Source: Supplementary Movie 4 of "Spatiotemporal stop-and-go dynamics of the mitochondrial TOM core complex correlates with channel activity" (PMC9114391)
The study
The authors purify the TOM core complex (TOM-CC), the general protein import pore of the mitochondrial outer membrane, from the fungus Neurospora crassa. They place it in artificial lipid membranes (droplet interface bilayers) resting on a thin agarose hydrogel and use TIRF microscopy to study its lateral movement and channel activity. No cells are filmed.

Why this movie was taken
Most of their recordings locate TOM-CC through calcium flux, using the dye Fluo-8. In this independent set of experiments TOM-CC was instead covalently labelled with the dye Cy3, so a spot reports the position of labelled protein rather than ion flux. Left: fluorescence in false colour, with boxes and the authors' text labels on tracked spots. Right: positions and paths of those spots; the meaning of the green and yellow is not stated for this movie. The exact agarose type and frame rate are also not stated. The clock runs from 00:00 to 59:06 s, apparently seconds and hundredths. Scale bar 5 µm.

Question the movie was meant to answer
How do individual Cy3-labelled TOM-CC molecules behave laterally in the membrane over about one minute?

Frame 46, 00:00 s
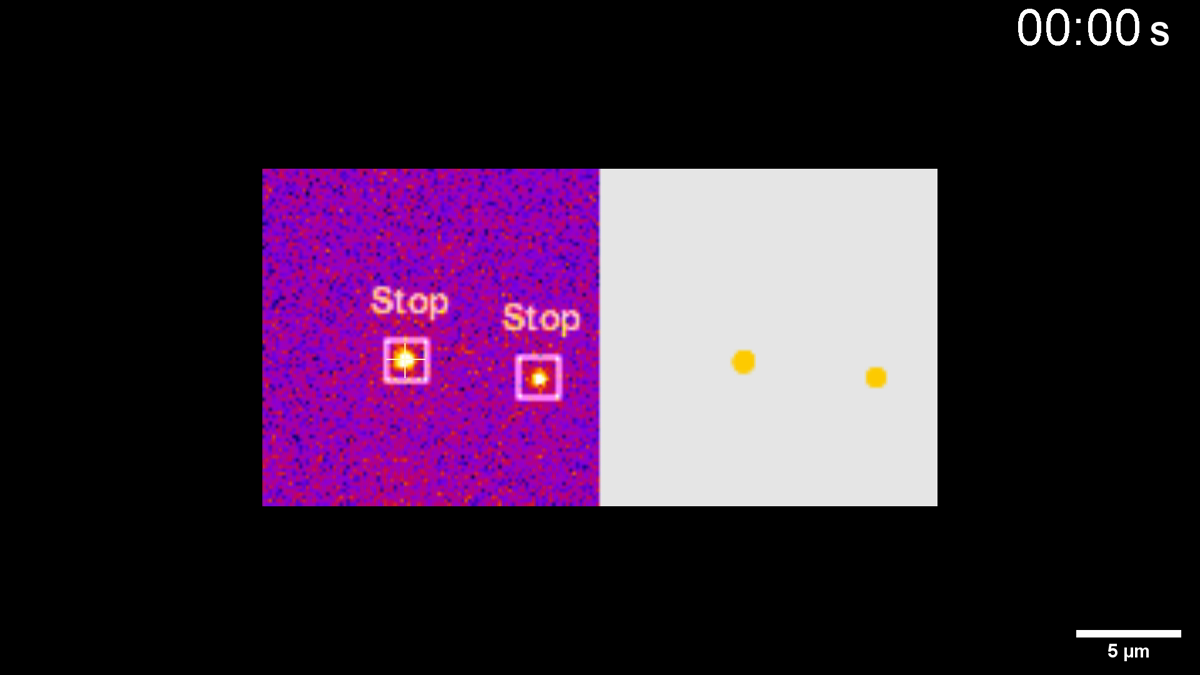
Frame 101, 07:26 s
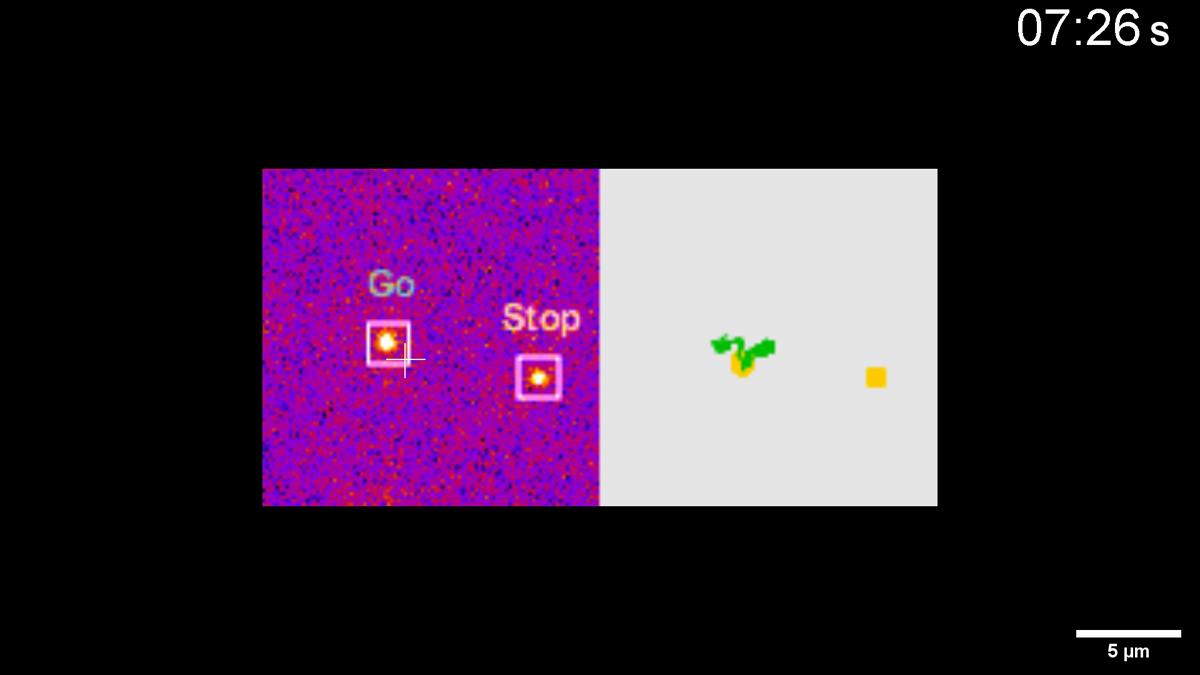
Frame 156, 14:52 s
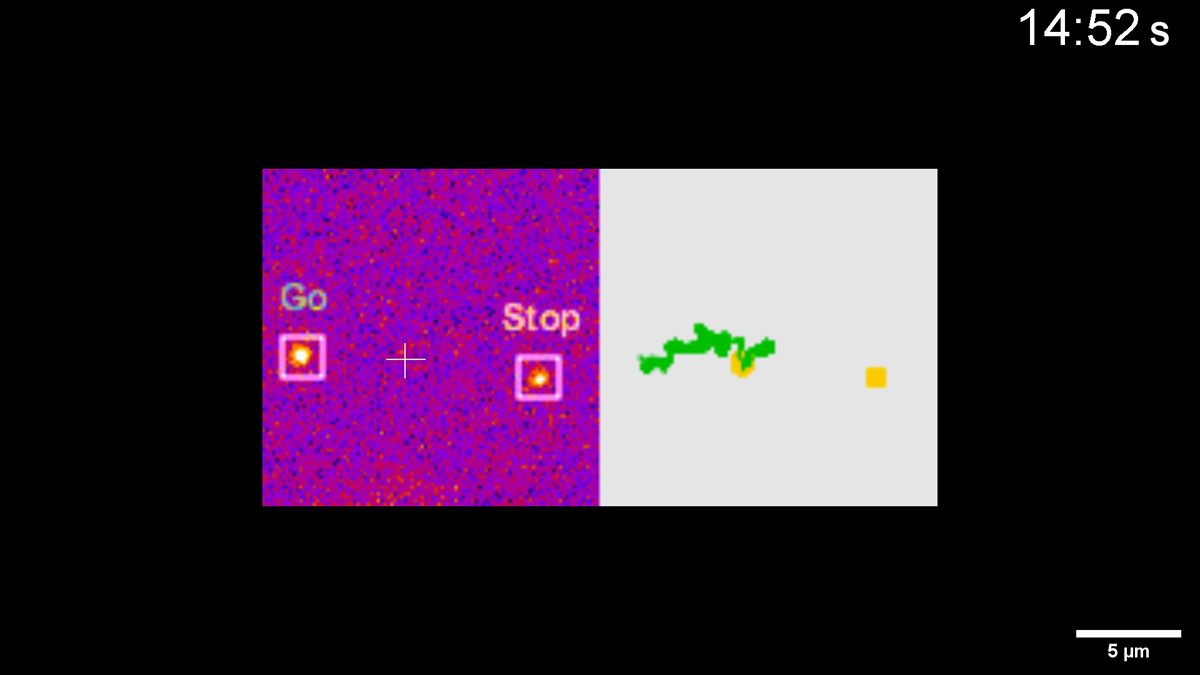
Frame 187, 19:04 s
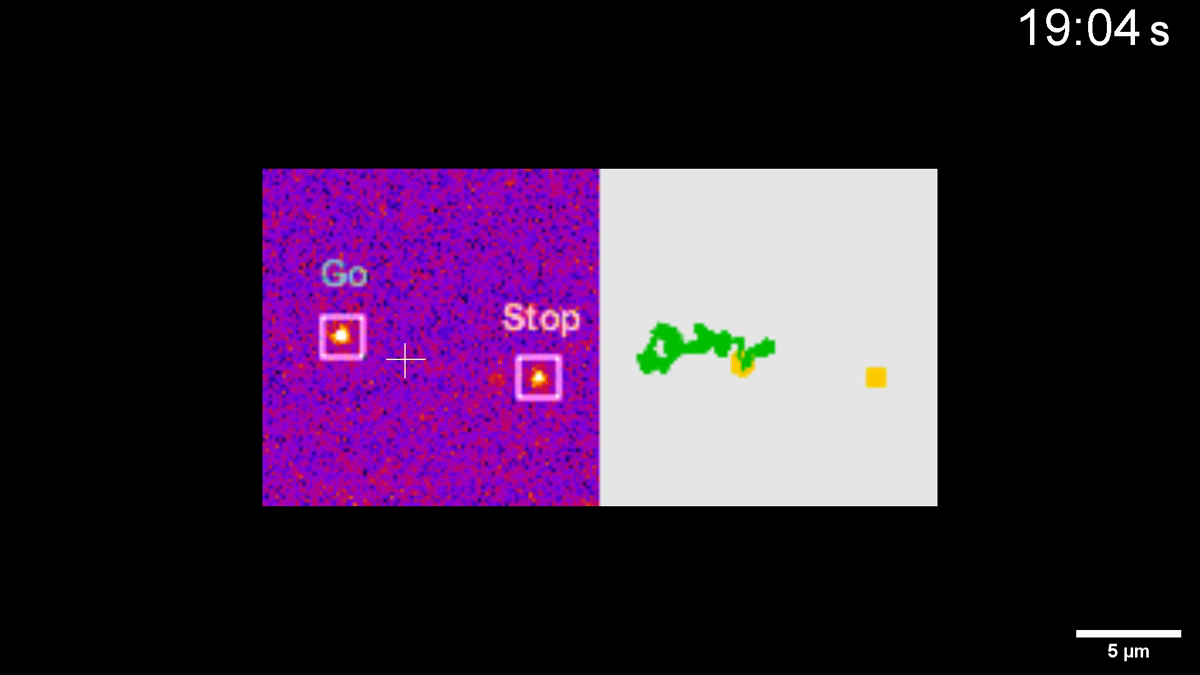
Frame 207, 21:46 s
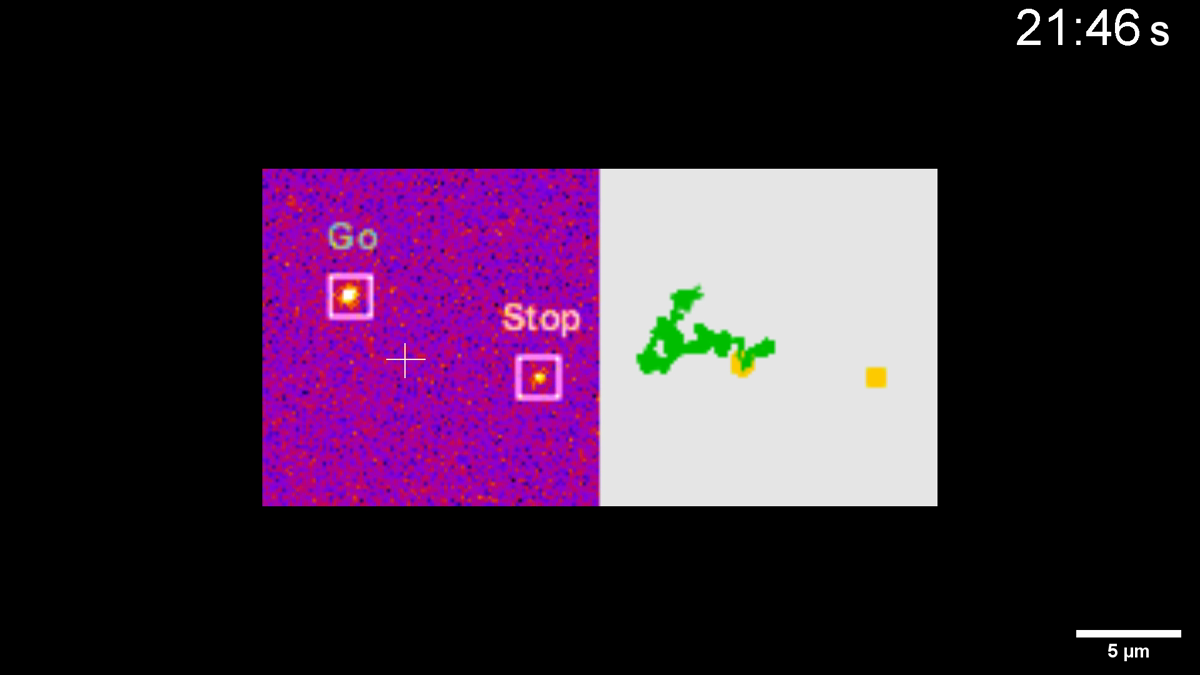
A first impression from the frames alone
The same particle is held twice at the same place, with no other firm stop in about 50 s of wandering. Seen: the particle starts held, leaves near 3.5 s, roams several µm, stops at the original site from about 33.95 s, stays within about 0.1 µm for about 5.8 s, and leaves again. Across all the other membrane it explores it makes no comparable stop, and per the notes it also passes within 0.1 to 0.2 µm of the site without stopping. Inference: if arrests came from generic contact with the agarose, stops should be scattered. One rare, fixed, short-range trap that does not catch on every pass fits better. Candidates are a gel feature, an immobile unlabelled TOM-CC or subunit, or something the particle left there. A missed capture could mean that either the trap or the particle must be in the right state or orientation, for example with a Tom22 domain facing the gel. Pooling stops across particles as independent events would hide such site memory.

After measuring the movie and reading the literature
Protein stops twice at one fixed spot
In one recording, one labelled mitochondrial import pore diffusing in an artificial membrane is held twice at the same point about 30 seconds apart, which the authors already report and attribute to an anchor in the gel underneath.

TOM-CC, the import pore of the mitochondrial outer membrane, has Tom22 domains that can reach the agarose film under the artificial membrane. In this movie one Cy3-labelled particle begins held, wanders, and is held again. This is one return by one particle in one movie, and a population test cannot be run on the files available.

The two holds are at one place. Fitting the raw spot with the drawn cross masked out, their centres differ by 0.018 µm, with about 0.01 µm uncertainty per axis. An immobile neighbour shows equal jitter and no drift. In between, D is near 0.3 µm²/s. Planted pauses show that other holds of 0.7 s or longer would have been found; shorter ones would not. On a uniformly sticky gel, a random stop would fall within 0.05 µm of the first about twice in 10,000 trials, but the example was chosen for display.

Several measurements speak against a general rare trap. One S7 molecule stops at three places, and the paper's Fig. 5a circles eight mostly separate anchorage sites. AFM shows agarose strands everywhere on the sub-micrometre scale, so agarose alone does not explain why this particle found no second site. A return after 30 s is also unusual for a single point trap: 7-8% of simulated walkers return between 10 and 55 s. S3 could not test re-stopping, and no opened movie shows a second clear case. Tom40 and OmpF boxes show no holds of about a second in S5 and S6, although the paper says about 15% of OmpF are transiently trapped.

The missed pass rests on one frame, 0.1-0.15 µm away at 5.95 s, while the particle moves about 0.4 µm between frames. Interpolated paths make an unseen contact likely, yet leave a 10-27% chance of none, depending on an unmeasured trap reach. State- or orientation-dependent capture is possible and untested, as are an unlabelled partner and something left behind.

The paper already reports the finding. Text, Movie S4 legend and Fig. S8b,c describe this particle stopping at the same position on a second crossing and propose an agarose anchor; the cross was drawn to mark it. Fig. 4c reports another double stop, and reviewers and authors discuss polysaccharide islands. A fixed anchor is the best reading for this particle; its identity and Tom22's role here are inferred. What remains new is only the numbers.

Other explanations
Uniformly sticky gel with coincidence: about 2 in 10,000, but the example was selected; scattered stops in Fig. 5a and S7 favour many sites; 6%.
Tracker, cross or drift artefact: excluded by masked raw-spot fits and neighbour; under 1%.
Immobile unlabelled TOM-CC or subunit: no evidence for or against; about 12%.
Something left behind, or memory in the particle: no test; not needed. A walker released 0.3 µm from one absorbing point returns within 55 s in 45-56% of runs, but in 10-55 s only 7-8%, and in 25-35 s 2%, so the late return is itself unusual on this model, which counts against a fully ordinary account. With other sparse traps, the original was captured first in 37-57% of runs (60 runs per setting). About 4%.
State- or orientation-dependent capture: a missed pass is not seen; path interpolation makes an unseen contact likely (73-90%) but assumes Brownian motion and a trap reach that was not measured. Compatible with any fixed-site account.

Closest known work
PMC9114391 (source, opened): same particle, same two holds, same fixed-anchor reading. What is left as new: only my numbers (0.018 µm agreement, chance estimate, pause sensitivity) and the untested missed-pass idea.
PMC5691105 (opened, passages): prion protein and Thy1 in neurons show repeated temporary arrests lasting seconds; in cells, and re-stops at one site not reported in the passages I read.
PMC8394669 (opened, passages): recurrence-matrix method to find trapping in single trajectories; no TOM.
PMC12648644 (abstract opening only): simulations linking Tom22 motion to Tom40 pore dynamics.

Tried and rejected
Cross bias: masked and unmasked fits agree to about 0.02 µm. Drift: neighbour stable. Repeated frames: none. Other holds of 0.7 s or more: none, with planted-pause control. Re-stop of the S7 upper-left molecule near y 94: rejected, the later yellow box belongs to another molecule. First S7 box detector missed most boxes, replaced. Brightness change at holds: confounded by dimming. In S3 I measured 3.3 µm between two trapped sites, which does not match the rebuttal's "almost the same location"; I may not have measured the same pair.

